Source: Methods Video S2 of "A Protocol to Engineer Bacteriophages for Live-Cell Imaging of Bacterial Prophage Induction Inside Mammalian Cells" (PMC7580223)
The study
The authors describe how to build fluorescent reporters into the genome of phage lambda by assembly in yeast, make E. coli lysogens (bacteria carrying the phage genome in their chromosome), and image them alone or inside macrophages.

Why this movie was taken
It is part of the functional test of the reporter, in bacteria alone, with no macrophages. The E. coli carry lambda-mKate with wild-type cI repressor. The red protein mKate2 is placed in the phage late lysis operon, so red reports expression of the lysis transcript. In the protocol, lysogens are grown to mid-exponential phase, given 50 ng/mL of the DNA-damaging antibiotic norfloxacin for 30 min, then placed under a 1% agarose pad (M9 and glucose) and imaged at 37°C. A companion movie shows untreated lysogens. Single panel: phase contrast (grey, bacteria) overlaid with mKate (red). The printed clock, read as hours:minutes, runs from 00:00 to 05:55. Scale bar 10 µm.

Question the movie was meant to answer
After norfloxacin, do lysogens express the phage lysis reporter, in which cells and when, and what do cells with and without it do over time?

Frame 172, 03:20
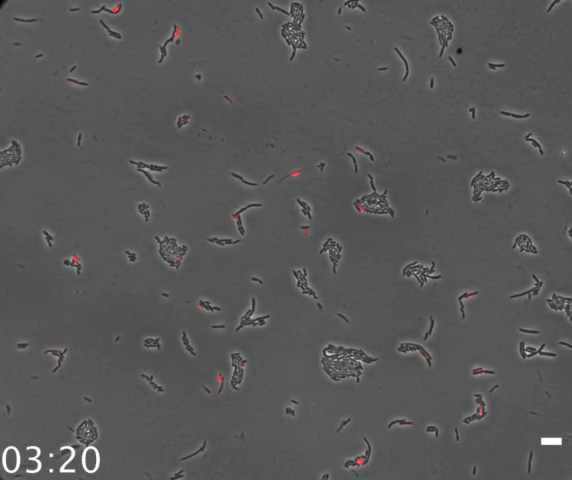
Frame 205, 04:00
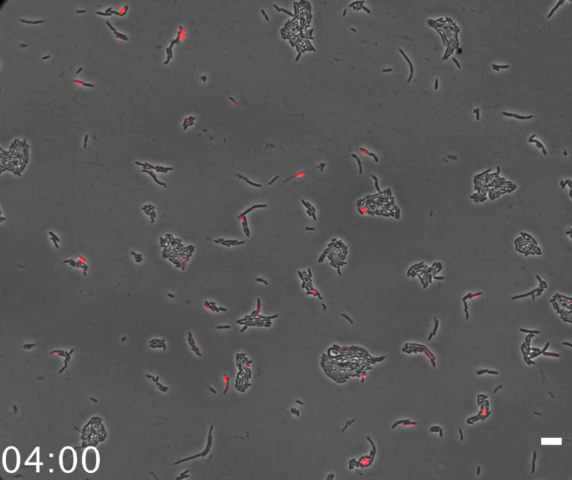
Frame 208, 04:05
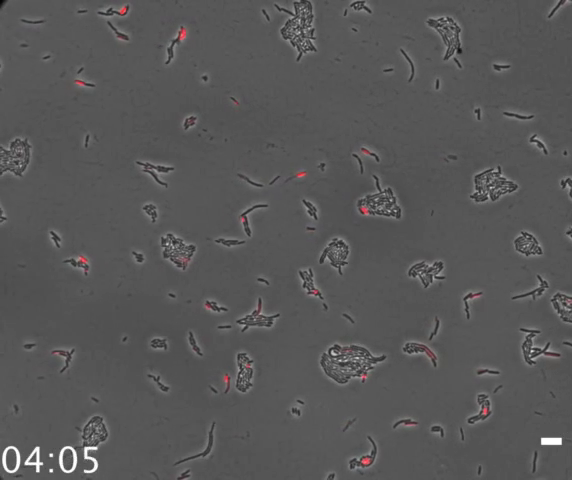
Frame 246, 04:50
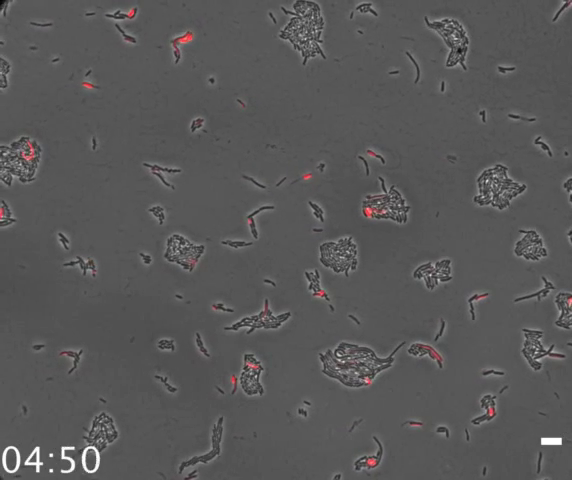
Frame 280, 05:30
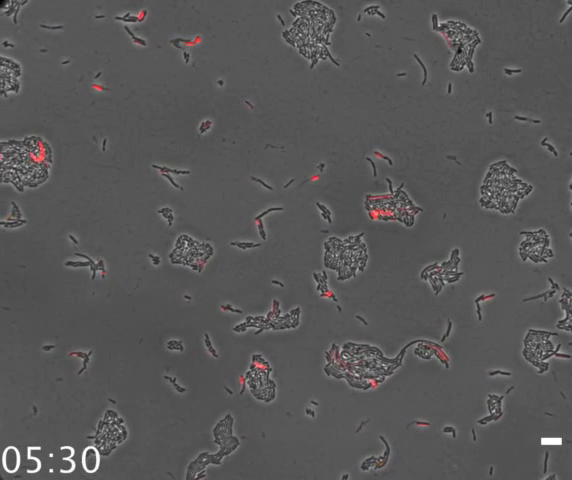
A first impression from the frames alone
The mKate-positive patch grows as end-to-end rows, so lysis-operon-positive cells may still elongate or divide. Seen: one corner cell becomes positive around 03:05 and stays bright. From about 04:25 a row of positives extends from it. From about 04:35 a separate, long, thin positive cell or chain appears along the opposite edge and seems longer by 05:30. Little obvious lysis occurs in the patch. Known: productive lambda induction normally ends in lysis and blocks further proliferation. Inference: besides new switching in sisters with shared damage, some positives may be growing or dividing with the late operon on, an abortive and partly heritable induced state. The contact sheets do not allow lineage assignment.

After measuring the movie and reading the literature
Neighbouring bacteria switch on late; none seen dividing
The bright patch in this bacterial colony appears to spread because bacteria that were dark light up in place at different times; no bright bacterium was seen to divide, though the colony is too crowded to rule it out inside the patch.

What could not be tested comes first. Cells are 2-3 pixels wide and touch, so no lineage can be drawn inside the red patch, and a division within it could be missed.

Norfloxacin damages DNA, which can relieve lambda repression and start the lytic program. Red means the late lysis transcript is made, so a red cell that divided would be surprising. The first reader saw a red patch grow and suggested that red cells grow or divide.

The patch and its timing are real. A corner object turns red at about 180 min, a row at 260, a long rod on the opposite edge at 275-285, and a right-hand group at 320. But the row does not grow outward. It appears dim over most of its span, at about 30 grey levels beside a corner of about 175, and brightens to 168 with its right edge still for 85 min while the colony enlarges. That is what pre-existing dark cells switching on would look like. Across the field, 71 of 74 separate red tracks start dim, and the three exceptions are a lysis remnant, an object entering the frame, and a piece of an already red group. In 15 inspected positives I saw no clear division.

Slow elongation is a different matter. The long rod was already long before it was red, yet its red length rose 10-15% in about an hour. One isolated filament kept growing at about half its former rate after turning red and then lysed; another stopped. Three further cells were hardly growing before red and say nothing. So the strict claim that positives stop elongating is also wrong. One crowded filament, track 34, remains ambiguous.

The patch probably lyses in part. Red in the corner fell sharply in one 5-min step at 335-340 min, with no matching gain in the row, and the dark body seems to vanish, although a fixed-box phase mean did not change. Elsewhere about 16 of 38 positives were lost, with widely spread delays; 22 were not lost by the end. The row and rod were watched too briefly for survival to need an abortive state.

In the untreated movie one long positive also persisted without a visible split.

The source paper shows the movie only as an example. Division block and delayed lysis in induced lambda lysogens are known. Whether neighbours switch together through shared ancestry is untested.

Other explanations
1. Positives divide and pass the late-operon state on (about 5%). For: the patch expands for almost 3 h, and division inside touching red blobs cannot be seen. Against: 0 clear divisions in 15 inspected positives; 71 of 74 tracks begin dim; the row began at about one-sixth of corner brightness with a fixed edge.

2. Positives elongate without dividing: likely (about 65%) as a minor part, at the top rod and filament track 1; under 5% as the cause of the row. For: +10-15% and 30.9 to 34.8 px. Against: fixed row edge; growth slows in both clean isolated cells that were growing before red (2 of 2, tracks 1 and 6). In track 1 red length rises 17 to 24 px, more than phase length does, so red length overstates growth.

3. Threshold or blooming alone (about 5%). For: lengths depend on brightness. Against: separate red objects over separate dark rods, and half-maximum edges.

4. Phage or mKate released from the corner reaches neighbours (about 2%). Against: row and top rod switch on before the corner loss at 335-340 min; lambda immunity is expected in a wild-type cI lysogen (established knowledge). Release from other cells was not tested.

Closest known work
Nearest, opened: PMC3961180. Lambda Kil, from defective or complete induced prophage, blocks FtsZ rings; cells filament without dividing, and kil+ phage lyse about 30% later than kil mutants. Same: induced cells can lengthen without dividing before lysis. Differs: heat induction in culture, no late-operon reporter, no microcolonies. Left as new: only the timing of switching among neighbours in one colony, which is undemonstrated as a lineage effect.

PMC2147009, opened: UV-induced lambda lysogens show ordered early, middle and late transcription and altered or suppressed host division genes. Differs: population transcripts.

Abstract only: PMC5300877, lysis and lysogeny events in one infected cell; PMC9927085, single-cell burst variation in lysis-deficient lysogens; PMC6414640, filamentation and SOS after ofloxacin.

Searches found no report of division with the lambda late operon on; this is a limited search.

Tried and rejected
Phase dark-run length of the top rod failed (zero throughout). First half-maximum lengths for it (15.5 to 21.5 px) partly followed brightness and were replaced by local half-edges. Lineage tracking in the patch was not possible. Growth fits for clustered tracks 35 and 36 are unreliable (objects merge or split), and track 9 (0.12 to 0.03 per h) is a touching pair, so it is not counted. A fixed-box phase mean did not register the corner loss. 'Not lost' tracks include track 10, a remnant of a lysed filament. Duplicate video frames were reduced to one per 5-min step.

